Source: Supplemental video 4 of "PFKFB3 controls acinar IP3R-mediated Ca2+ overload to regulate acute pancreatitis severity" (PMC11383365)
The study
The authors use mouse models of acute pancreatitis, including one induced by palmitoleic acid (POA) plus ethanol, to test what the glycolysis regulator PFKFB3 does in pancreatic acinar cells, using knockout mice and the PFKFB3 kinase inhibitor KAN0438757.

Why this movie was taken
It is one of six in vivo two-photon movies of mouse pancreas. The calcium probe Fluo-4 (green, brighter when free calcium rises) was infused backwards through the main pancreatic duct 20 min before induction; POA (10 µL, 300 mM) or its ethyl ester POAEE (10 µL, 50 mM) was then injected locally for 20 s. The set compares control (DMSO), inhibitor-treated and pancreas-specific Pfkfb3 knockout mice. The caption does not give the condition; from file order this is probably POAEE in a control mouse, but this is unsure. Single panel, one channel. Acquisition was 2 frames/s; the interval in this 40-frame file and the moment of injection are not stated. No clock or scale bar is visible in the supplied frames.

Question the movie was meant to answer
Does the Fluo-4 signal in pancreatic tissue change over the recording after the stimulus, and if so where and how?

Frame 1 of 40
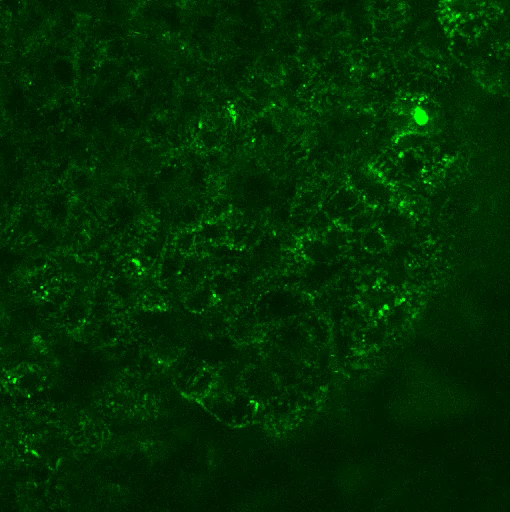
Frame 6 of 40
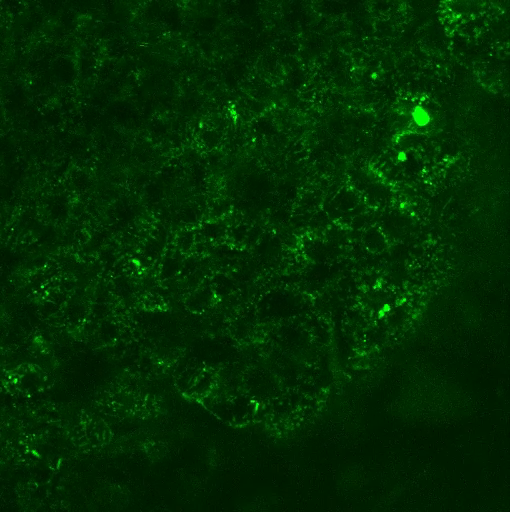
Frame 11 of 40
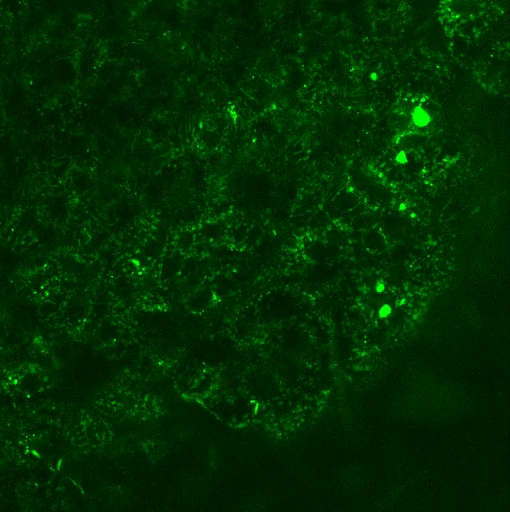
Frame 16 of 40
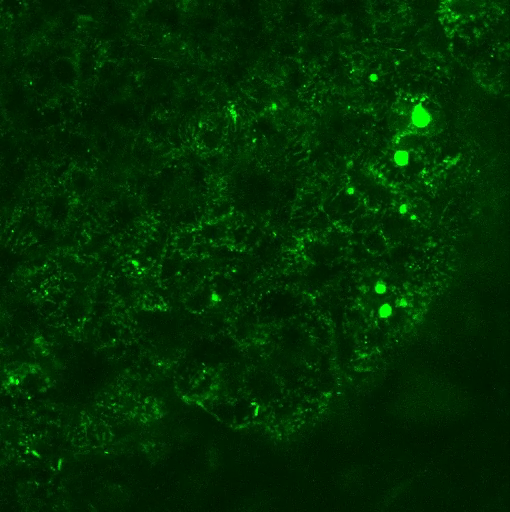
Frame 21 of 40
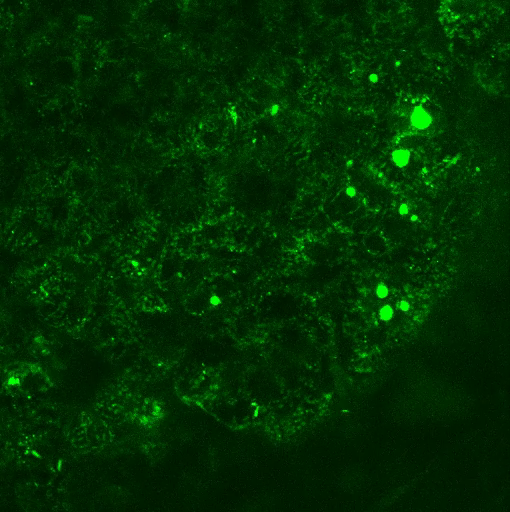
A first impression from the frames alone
A pre-existing curved tract runs between the sites of the two largest bodies and becomes beaded as they swell. Seen: at frame 1 a thin bright crescent already leads from beside the largest body toward the place where the second body grows. It persists, looks beaded from roughly frame 14 onward, and bridges a shrinking gap by frames 36-40. The notes treat these as separate bodies. Inference: both could be dilations of one apical canaliculus or intercellular cleft, so fluid and dye could move between them. Alternatives are a granule-rich cytoplasmic rim squeezed between two vacuoles, or a cell border lying there by chance. Real continuity would favour a lumen or cleft origin at this site.

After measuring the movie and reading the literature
Bright strand between two swelling bodies: link unproven
In one place in an injured mouse pancreas a thin curved bright strand lies between two swelling dye-filled bodies from the first frame, but it stops short of one of them, does not become more beaded, and is met only when the bodies grow into it, so the movie does not show that they share a channel.

When fatty acid esters injure the pancreas, bright Fluo-4 bodies swell in the tissue. If two were bulges of one channel, that would point to a swollen lumen or cleft and not separate vacuoles. The first reader saw a curved strand between two large bodies and proposed this. The decisive tests, a z-stack, a membrane marker and bleaching, cannot be run on this one-channel, one-plane movie, so any connection is untested.

The strand is real: one strand, one pair, one movie. It is there at frame 1 and stays in place. A path from body 1 to its foot is brighter than 99% of random pairs.

The parts that suggest a link fail. Body 2 is already a separate spot at frame 1, about 12 px beyond the foot, with background between. The full path is ordinary, at the 62nd percentile, and the direction from body 2 to the foot is no brighter than others, rank 0.39 to 0.61 of 18. Beading does not increase, although the brightest part shifts late toward body 1. The bridge forms because body 2's edge grows about 15 px and body 1's about 10 px toward a fixed strand. Whether they then count as joined depends on the cut-off: frame 30 at grey 120, 34 at 160, never at 170 or above. In mid-strand the late brightening is no more than that found off the strand at the same distance.

Some results go the other way. Body pairs in movie 5 start better linked than random spots, but there are only six; pairs in movies 1 and 2 do not. Bodies in movie 2 lie closer to linear features than chance, possibly because bright bodies create those features. Two spots elsewhere in this movie do fuse. Growth of the pair is uncorrelated, but the test lacks a positive control and counts for neither side. No clear equivalent strand was seen in any of the five other movies in the frames inspected.

The best reading is two bodies growing separately beside a stationary bright structure until they meet it. A shared lumen out of plane stays possible, at about one in ten.

The paper shows these frames in Figure 5F and plots average fluorescence only; Figures S11 and S15 add no imaging of this. Large dye-filled vacuoles from apical compound exocytosis are already known in isolated cells, so even a real link to body 1 would fit a known process. This should rank low.

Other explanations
1. Both bodies are dilations of one branching lumen or intercellular cleft, about 15%. For: Fluo-4 was infused through the duct; linear bright structures at cell borders occur in movie 3; strand is pre-existing; movie 5 pairs linked above chance (6 pairs). Against: gap at background at frame 1, foot direction not special, waist neither widens nor fills. Not excluded, because the link could run out of plane.

2. Body 1 alone is continuous with the strand, body 2 separate, about 15%. For: faint link at frame 1, path at 99th percentile; body 1 absorbs the near end of the strand. Against: nearness to a saturated body looks the same.

3. Neither of the above, including focal change or a different structure, about 5%. Global drift is about 2 px, too little for a 15 px edge advance; slow focus change is not excluded.

Blur and saturation contribute under every reading: joining depends on the cut-off (frame 26 at grey 110, 30 at 120, 34 at 160, never at 170 or above). They cannot make the frame 1 strand.

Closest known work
Nearest opened: PMC6023832 (part read): endocytic vacuoles filled with membrane-impermeant dyes in isolated acinar cells, larger with supramaximal CCK or bile acid. Same: round bright compartments under pancreatitis inducers. Differs: isolated cells, other stimuli, no Fluo-4; no tract between two bodies in the part read.

PMC9406838 (passages), review: excessive granule fusion at the apical membrane makes giant post-exocytic structures that close into vacuoles up to 10 um. Same: a known route from lumen to large vacuole. Differs: not an in vivo observation of two bodies on one strand.

PMC7469629 (passages): post-exocytic Omega structures become vacuoles; mentions possible uptake from a congested lumen. Differs as above.

PMC9165796 and PMC6203801: opening lines only, not opened.

Left as new: only the unproven possibility of one lumen with two dilations in vivo; nothing shown.

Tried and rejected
Body 1 window in a check was misplaced, giving late merge frames (33, 35); the body-to-body sweep in a check replaces them (30, 34). First script failed on an import. Seed-to-tract distance: no enrichment here (27% of 22 bodies within 13 px v 31% of tissue), little in movies 1 (37 v 31%, 68 bodies) and 5 (23 v 22%, 13). Movie 2 went the other way, 54 v 28% (28 bodies); 7 of those were bright at frame 1 and may make the ridges themselves, so this is unresolved. The detector does find the crescent (195 px). Growth correlation dropped as evidence: no positive control. Volume exchange not testable, bodies saturate. The code 'not real' refers to the claimed tract reaching both bodies and becoming beaded; the strand itself is real.

